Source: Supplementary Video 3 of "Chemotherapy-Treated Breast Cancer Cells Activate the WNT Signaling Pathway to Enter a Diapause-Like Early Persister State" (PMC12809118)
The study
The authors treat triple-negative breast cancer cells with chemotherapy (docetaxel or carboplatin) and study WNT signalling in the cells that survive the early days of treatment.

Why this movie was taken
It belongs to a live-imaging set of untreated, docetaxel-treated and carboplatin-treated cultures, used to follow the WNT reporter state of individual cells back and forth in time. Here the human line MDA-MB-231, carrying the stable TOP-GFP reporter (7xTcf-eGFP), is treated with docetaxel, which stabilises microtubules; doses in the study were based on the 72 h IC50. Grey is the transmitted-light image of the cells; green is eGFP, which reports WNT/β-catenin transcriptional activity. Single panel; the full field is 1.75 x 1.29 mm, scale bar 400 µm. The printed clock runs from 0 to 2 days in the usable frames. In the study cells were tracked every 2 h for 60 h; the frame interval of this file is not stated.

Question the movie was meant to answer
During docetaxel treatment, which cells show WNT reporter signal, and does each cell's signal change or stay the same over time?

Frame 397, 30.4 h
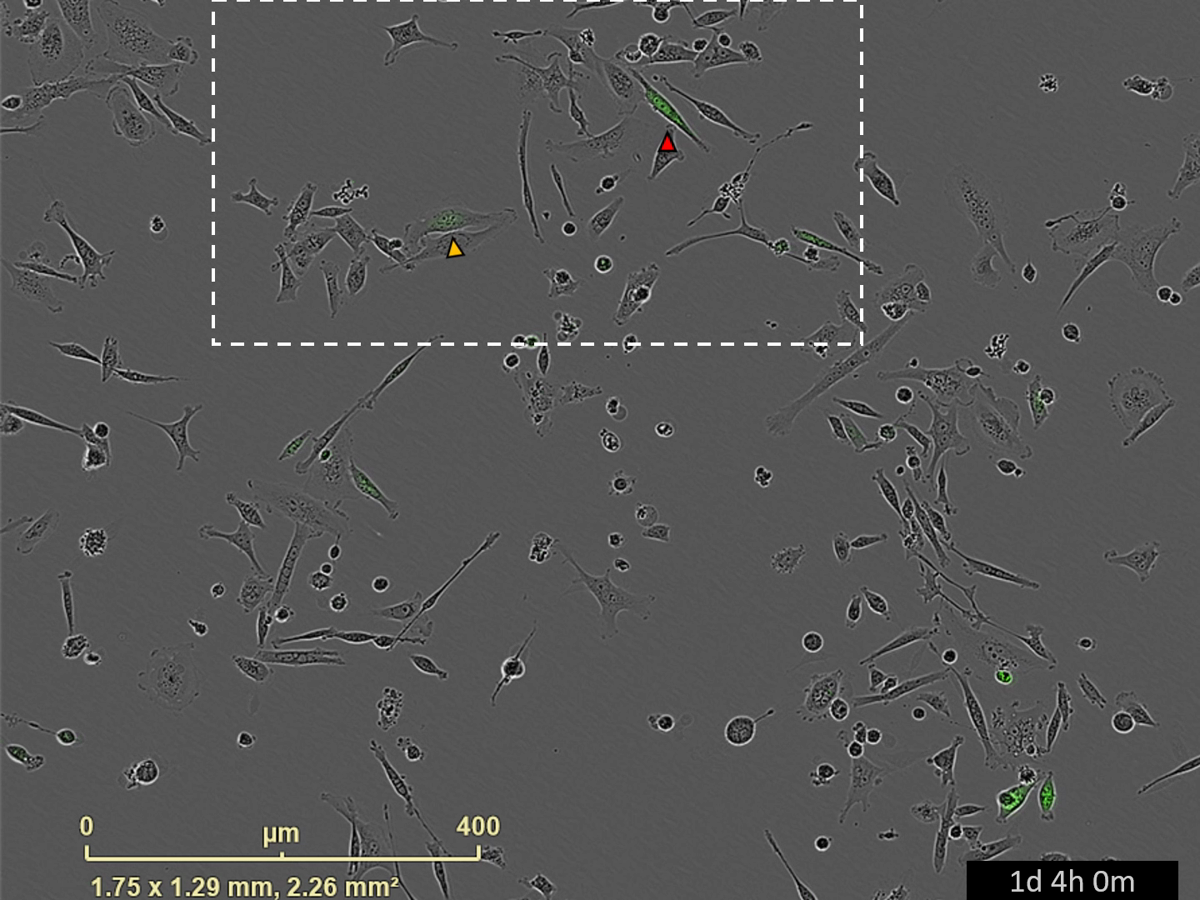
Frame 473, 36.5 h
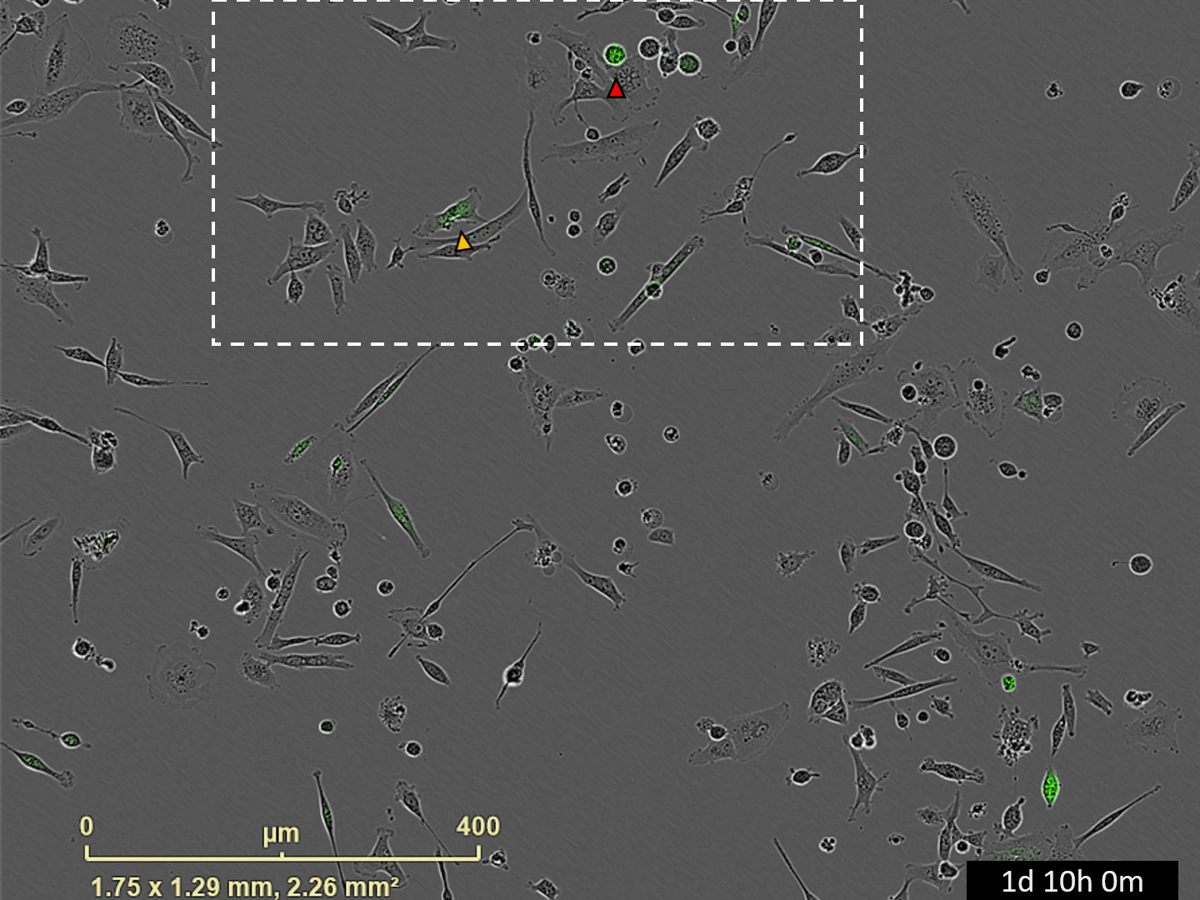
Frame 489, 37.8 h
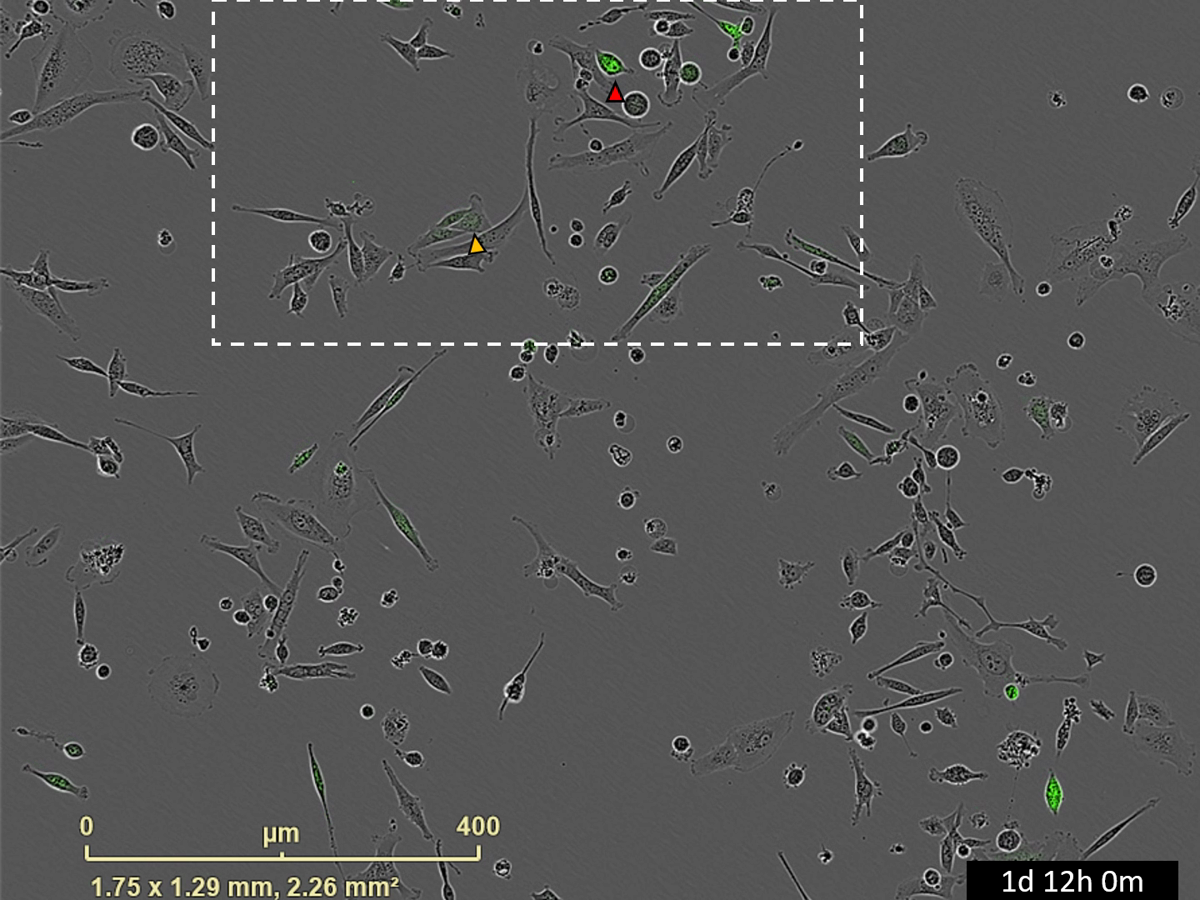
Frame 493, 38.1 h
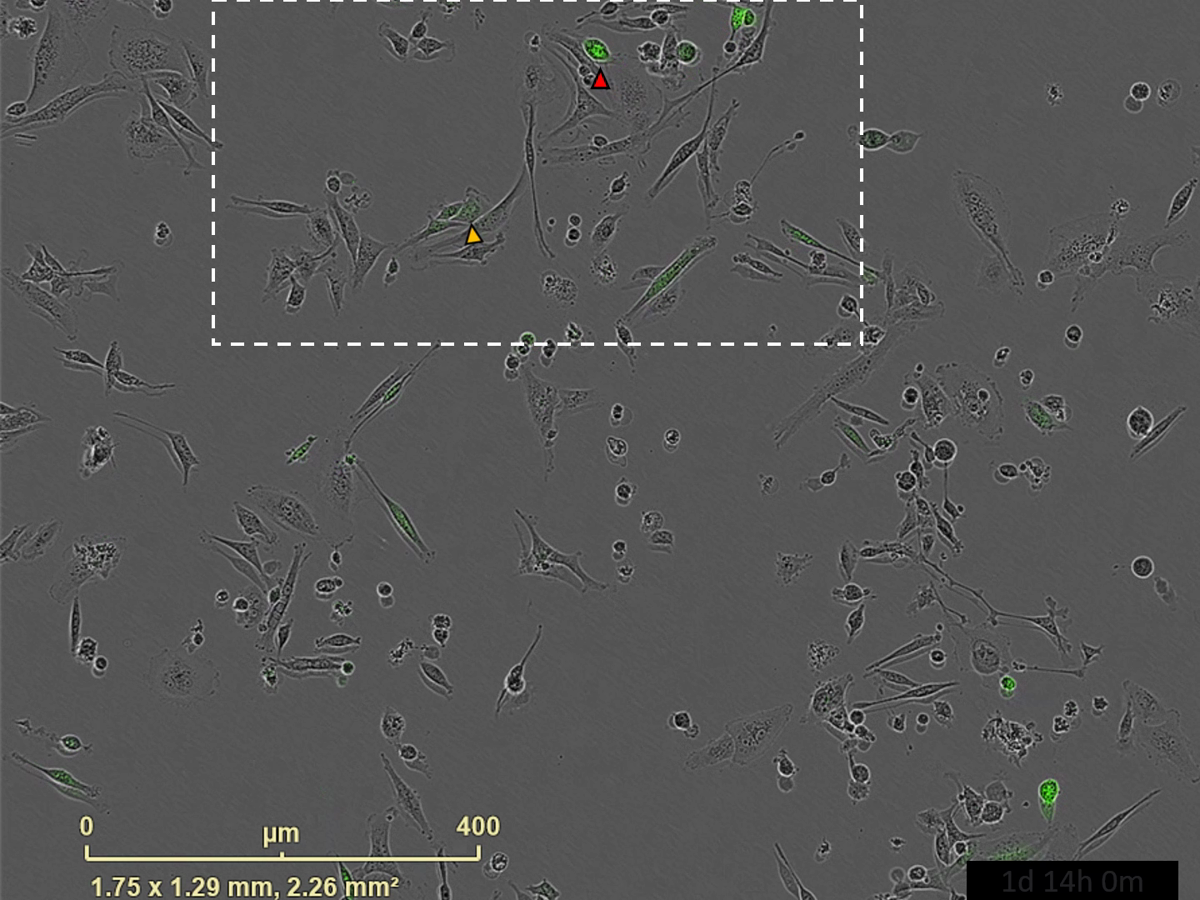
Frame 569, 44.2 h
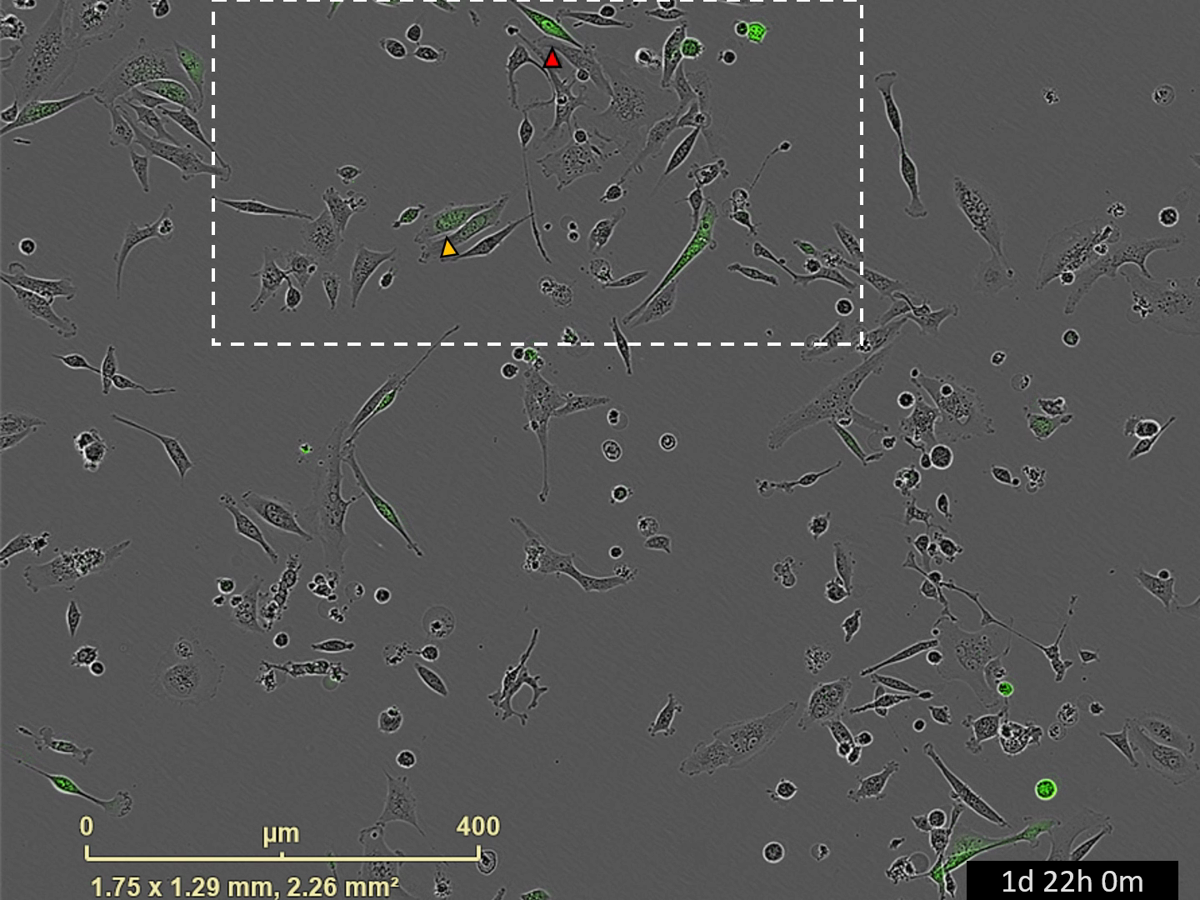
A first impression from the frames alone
A round body rides on or in a negative cell for about 8 h, and that cell then becomes strongly WNT-reporter positive. The frames show a round cell sitting at the tail of a broad negative cell at about 20-22 h on the printed clock. By 26-28 h a dense round body lies over the middle of that cell. It stays there to 34 h while the host crawls and narrows into a spindle, so it moves with the host. Faint eGFP is visible at the body and host by 32-34 h. By 36-38 h the body is no longer distinct, the spindle carries eGFP along its length, and a flat granular cell lies against it. The spindle stays bright to 48 h. Inference: the body could be an internalised cell (entosis or engulfment), or a neighbour that later spread off as the flat cell. The host's reporter gain follows this contact closely. Uptake of eGFP, contact-dependent WNT signalling, autofluorescent digested material or coincidence could each explain it. Until about 34 h a thin process also links this cell toward reporter-positive cells, so cytoplasmic exchange is another option. The notes do not describe this sequence.

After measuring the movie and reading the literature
A dark round neighbour, then the host brightens
In one docetaxel-treated cell, a round neighbour with no visible WNT-reporter signal for its first six hours sat on or in it for about ten hours; the host's signal first showed at the neighbour's position at 32 h and kept rising for 12 h after the neighbour was gone, but whether the contact mattered is untested.

What cannot be tested comes first. This file has no depth, no second label and too few cells for an activation rate with and without contact. So where the body lay, whose eGFP is seen and what caused it stay open.

The sequence itself is real, for one cell. At 18-20 h a large round cell sits at the tail of a broad reporter-negative cell. From 24 to 34 h a smaller round body lies over that host in 6 of 6 stills and moves with it as it narrows to a spindle. At 34 h the body bulges past the host's edge, and at 36 h it is gone and two dark cells flank the host. The simplest reading is that a neighbour rounded, perhaps in mitosis, and it or its daughters spread off alive. That identity is inferred from position and size across a 2 h gap.

The signal gives mixed evidence. In favour of the host's own reporter, the body reads zero at 24-30 h, the flanking cells stay dark, and the host's summed signal rises from 1385 at 32 h to 34879 at 48 h, most of it after the body is gone. The whole field brightens over the same period. Against it, the first green, at 32 h, lies at the body and not along the host, in both movies of this field. A thick or nuclear region of the host beneath the body would look the same, so this does not decide it, but transfer from the body cannot be dismissed.

Is a body needed? In a hand-picked count, 2 of 8 readable new positives carried one, 2 only touched one and 4 had none, including the authors' arrowed SV4 cell. Is it enough? Of 6 body-touching cells chosen as negative at 28 h, 5 stayed without new signal to 48 h and 1 showed a brief patch. Of 2 cells beside clearly green bodies, 1 stayed dark and 1 was that brief case. One other cell, A, turned on while touching a green-flecked particle. These counts argue against a rule, not against an effect in some cells.

SV4 shows the same field, so there is no independent repeat; SV2 and SV6 were only surveyed. The paper reports de novo activation in 58% of tracked docetaxel cells but marks no such contact in Figs 4 or S5. Taxane-promoted mitotic entosis is published. What remains is one well-seen example with an unproved link to WNT activation.

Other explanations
1. Contact or engulfment turns on the host's own reporter: about 15%. Hand-picked, unblinded count of readable newly positive docetaxel cells: 2 of 8 carried a round body (host, D), 2 of 8 only touched one (A, O), 4 of 8 had none (F, G, N, SV4 arrowed cell). So a body is not needed. Of 6 body-touching cells chosen because they were negative at 28 h, 5 showed no lasting or new signal to 48 h by eye or measurement, and 1 (near (980,652)) gave a brief patch, sum 490 at 44 h and 276 at 46 h, back to 0 at 48 h. That selection is biased, so no rate ratio is claimed.
2. Uptake of eGFP or signal from the body: about 10%, raised after a check. For: first green at the body's position; cell A turned positive at 12-14 h while touching a green-flecked particle. Against: body 0.0 for four stills, long later rise; of 2 negative cells beside clearly green bodies, 1 stayed at 0-7 throughout and 1 gave only the brief patch above.
3. Autofluorescent digested material: about 6%. Reporter-free cells with docetaxel (1 panel, Fig. S5A) show only a diffuse haze and no clear green cells, but at low resolution.
4. Cytoplasmic exchange through the process: about 3%; broken at 24-28 h, partner negative.
5. For the geometry alone, entosis with live release against surface riding: about 40:60, not separable here.
6. Narrowing of the host lifting weak signal over the display cut-off: may shift the onset earlier; does not explain growth after it is a spindle.

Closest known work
Nearest, opened in passages: PMC5505699 (eLife 2017). Taxol makes adherent cells round in mitosis and enter adherent interphase neighbours; shown in 16HBE and MCF7. Same: taxane, rounding beside an adherent host. Differs: internalisation was shown there by confocal imaging; it is not shown here. No WNT reporter in the passages read.
Also opened in passages: PMC9632905, senescent breast cancer cells engulf and digest neighbours after chemotherapy. Here the body may leave alive.
Seen in search only: PMC10907354, PMC10544585, PMC9960874.
What is left as new: only one time course in MDA-MB-231 with docetaxel in which a WNT reporter comes on in the host during such contact. Two searches for engulfment switching on WNT in a host found no match, which is a limited search.

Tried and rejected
My earlier wording that the body is a dark gap and that transfer is nearly excluded: withdrawn after the radial profile, which puts the first green at the body. 'Green bodies never colour neighbours': withdrawn, 1 of 2 such cells had a brief patch. SV4 as a replicate: rejected, same field. A contact/no-contact rate: not claimed, because cells were hand-picked. Cells B, C, E, H, J already positive, and I, K, L, M, P with unclear history, were left out of the count. D as the parent of the later positive cell P: plausible, not proven.

